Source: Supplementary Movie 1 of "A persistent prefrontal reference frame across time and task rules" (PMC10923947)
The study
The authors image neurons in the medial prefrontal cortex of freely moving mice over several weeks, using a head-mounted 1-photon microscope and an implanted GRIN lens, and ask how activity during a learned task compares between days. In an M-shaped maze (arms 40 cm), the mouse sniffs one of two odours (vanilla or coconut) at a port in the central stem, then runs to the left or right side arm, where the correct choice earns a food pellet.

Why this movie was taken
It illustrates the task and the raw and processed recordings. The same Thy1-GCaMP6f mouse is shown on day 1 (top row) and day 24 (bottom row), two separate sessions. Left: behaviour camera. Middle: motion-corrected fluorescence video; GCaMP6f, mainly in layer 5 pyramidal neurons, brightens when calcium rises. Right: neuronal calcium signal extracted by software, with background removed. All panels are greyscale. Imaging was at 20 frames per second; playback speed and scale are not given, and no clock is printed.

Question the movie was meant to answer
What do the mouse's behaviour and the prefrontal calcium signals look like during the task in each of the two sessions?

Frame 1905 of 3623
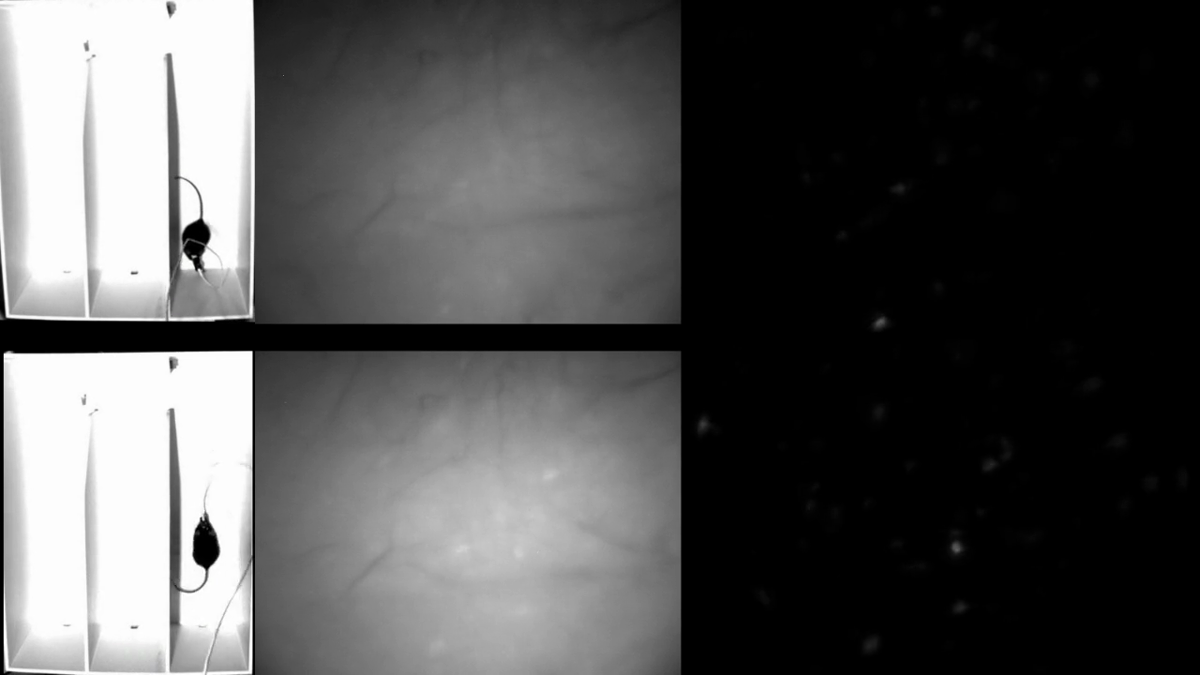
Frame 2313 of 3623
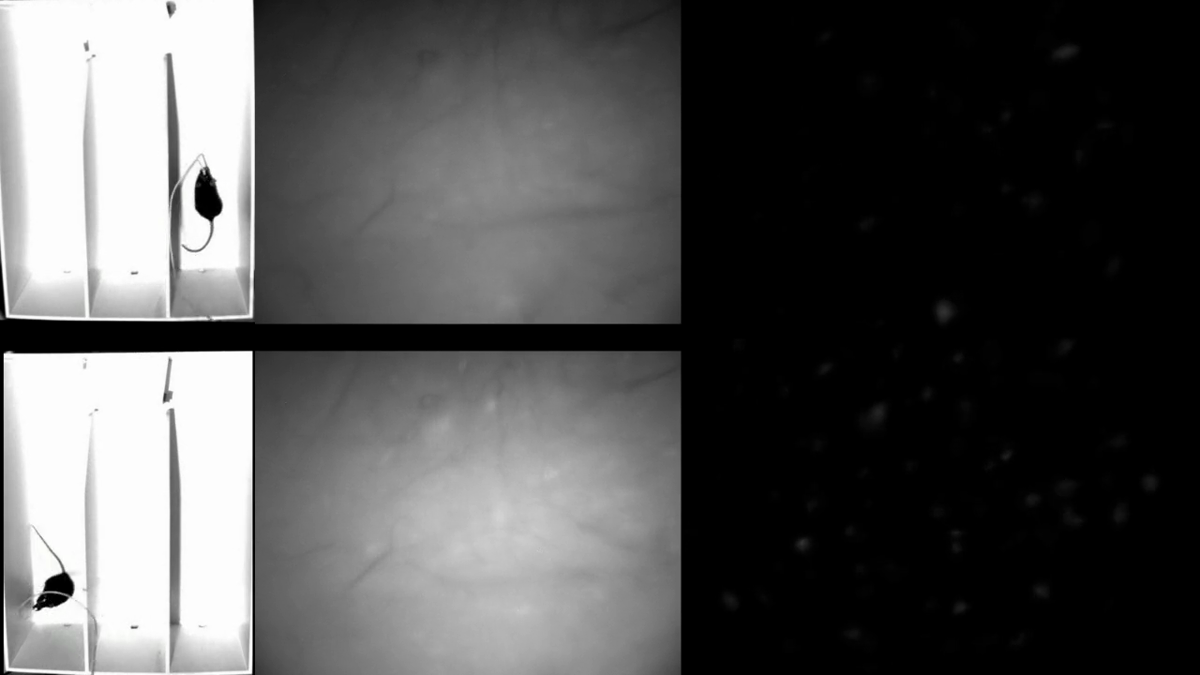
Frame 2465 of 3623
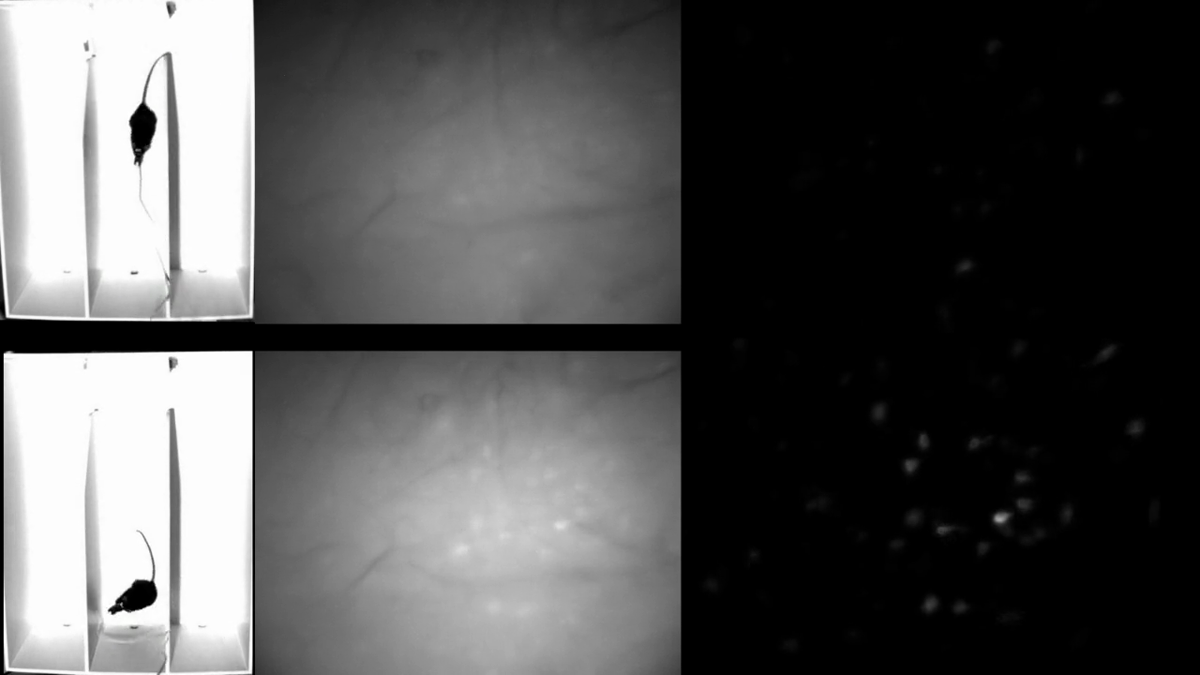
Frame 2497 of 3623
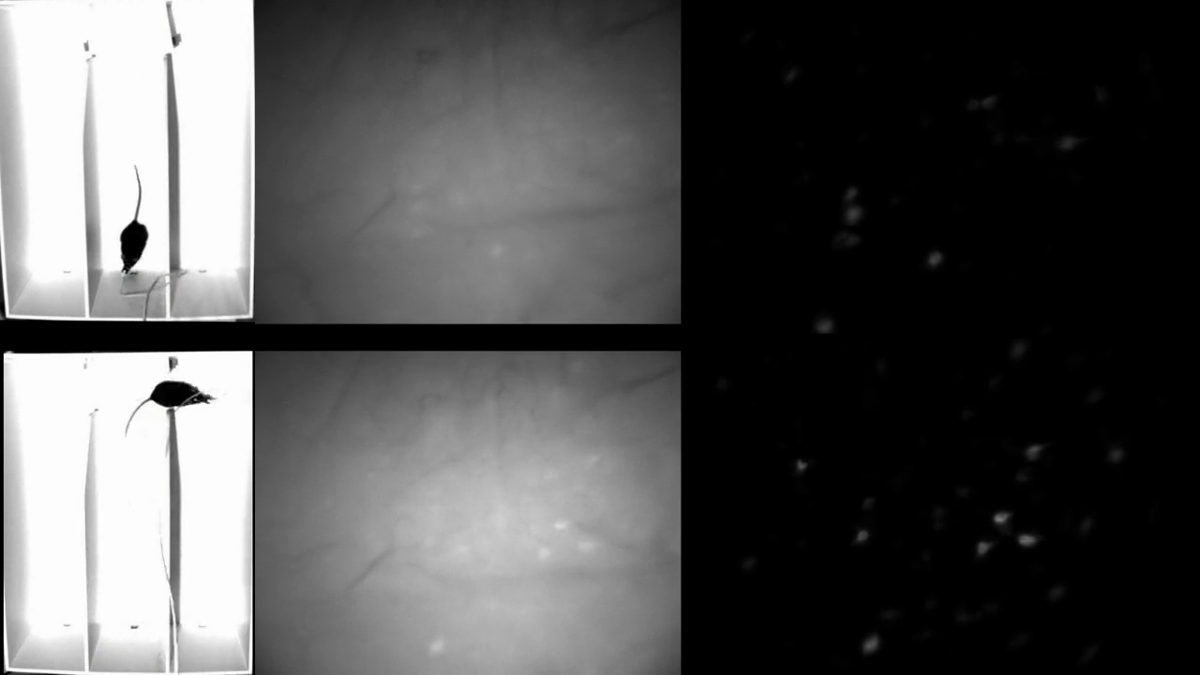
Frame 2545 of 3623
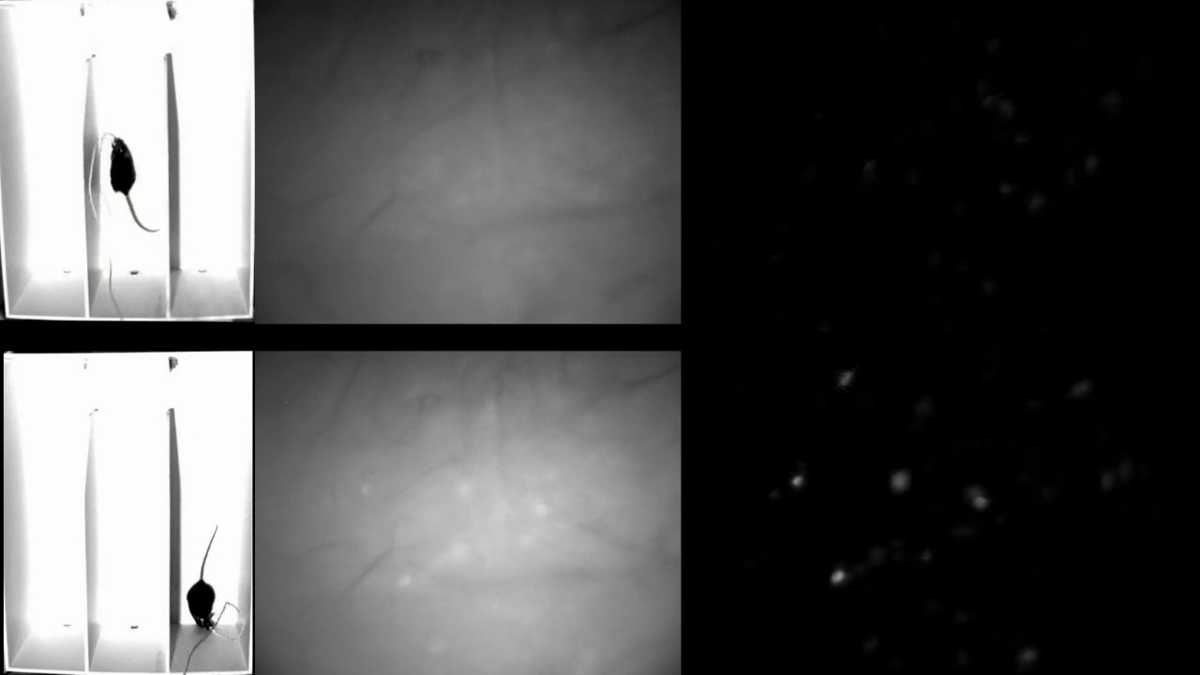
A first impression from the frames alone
Prefrontal neurons carry the right-run pattern while the mouse goes left. On the third left run, the active set low in the stem is almost that of a right run (notes: correlation 0.97, against about 0.8 with earlier left runs), though the mouse follows much the same stem path and enters the left arm. Only in the arm does the left pattern return. This separates an internal variable (odour identity, rule or intended side) from the action taken. The visit is then unusually short, so an error is plausible. The day 24 order L, L, R, L, R, L argues against slow drift; on day 1 the side is blocked (three right, then two left), so drift is a confound there. The error reading is inference, because odour and pellet are not visible.

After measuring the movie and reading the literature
Brain signalled "right" while mouse ran left
On one of four left runs on day 24, probably a mistake, the mouse's prefrontal neurons showed their usual right-run pattern as it left the odour port and ran the lower half of the central stem, then faded to the left-run pattern as it turned into the left arm.

A mouse that has learned "this odour means right" shows one prefrontal pattern in the shared stem before right runs and another before left runs. In correct trials cue, goal and turn agree, so the pattern could stand for any of them. One of the four left runs on day 24 seems to pull them apart. First the limits: this is one run in one mouse, and neither odour nor pellet is visible, so the cause is untested.

The observation is real but shorter than first described. Tracking gives the order L, L, R, L, R, L. At port exit and in the lower stem the third left run matches the right runs as well as they match each other; the other three lefts never do. Z-scored spots, the unprocessed panel and day-1 right runs agree; 16 of 22 side-preferring spots behaved as on a right run. But the match fades from mid-stem, is near zero before the junction and is left-like after it, while true right runs grow more right-like. It does not last to the junction.

Simple accounts mostly fail. The last left run also follows a right-arm visit but is left-like, which excludes memory of the previous arm and drift. Both doors were open. Body angle is less left-leaning than in most lefts, which keeps posture alive, yet a right and a left run with the same angle show opposite patterns.

Was it an error? Three signs agree. The stay was about half as long as the five others. The pattern these five share soon after arrival is absent, and activity stays high. The opposite door was shut after about 28 frames, not 91-112. I put an error at about 90%.

What the neurons held is open. Decoding across reversed odour rules (Fig. 6e) favours goal over odour, but in Fig. 3 "goal" explains little variance. The fade fits a change of mind as well as a slip of action.

The paper analysed only correct trials, and none of its six main figures or Supplementary Fig. 5 tests errors. The nearest study, a rat odour-place task, reports that prefrontal selectivity follows the chosen side on errors; a W-track study agrees. This run is therefore an exception to published averages. The authors hold the decisive data: run the correct-trial decoder, position by position, on the excluded error trials, with odour and outcome logs and head angle as a covariate.

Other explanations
1. Odour identity or memory, not intended side (about 30%). It would also persist on an error. Against: side decoding survives reversal of the odour rule (Fig. 6e). Not excluded.

2. Posture, path or speed (about 12%). For: from y 550 to 460 the body leans -2.7, -3.0, -7.4 degrees in L3, less left than L2 throughout, and Fig. 3 says position and speed explain far more activity than goal. Against: at y 550 R1 (-7.3) and L2 (-7.5) have the same angle and opposite patterns, and L1 (+7.6) leans right with a left pattern; x overlaps. Head angle was not measured apart from the body.

3. Previous arm (<5%): L4 also follows a right visit and is left-like.

4. Drift, focus, bleaching (<5%): L4, the last run, is left-like; R2 is right-like.

5. Extraction artefact (<3%): raw panel agrees.

6. Calcium lag from the port (about 10% as a full account). For: the pattern is strongest at exit and fades. Against: L3 is left-like at -28 before turning right-like, so it arises at exit.

7. Variability of a correct left trial (about 10%): only three left and two right comparison runs. Against: the odd visit falls on the same run.

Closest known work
Nearest: PMC9799972 (opened). Rats, odour-to-place T-maze; prefrontal choice-selective cells reverse on incorrect trials (r = -0.68), so they follow the coming choice, not the odour. Same kind of task, opposite outcome to L3, measured at the port as an average.

PMC7993991 (opened): rat W-track; prefrontal activity decodes the chosen side about as well on incorrect as on correct trials. Also opposite; no odour.

PMC4237901 (opened): rat mPFC delay cells; in an example, the side difference disappears on incorrect choices. Lost, not opposite.

PMC12999172 (opened): same group's data; burst-sequence composition not significantly different between correct and failed trials, burst rate higher on errors. The passages read do not ask whether the stem code follows goal or turn.

PMC9121833 (opened in part): not this test. PMC5992197: abstract only.

Left as new: one run in which the lower-stem pattern matched the untaken side. That neurons can follow a cue or goal instead of an action on errors is a familiar idea in general; I did not find it for this region and task in abstract-level searches.

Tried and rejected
Not supported: that the right pattern lasts to the junction; position matching shows it fades from about y 490, so the claim was narrowed to port exit and lower stem. The 0.97 is inflated by bright cells; z-scored and held-out tests replaced it. Previous arm, drift, extraction artefact and a closed door were tested and do not explain it. Body angle was added and weakens but does not remove the posture rival. Closing the opposite door is not unique to errors; only its early timing is unusual. The first door measures failed and were replaced. Day-1 left templates proved too unstable to use.

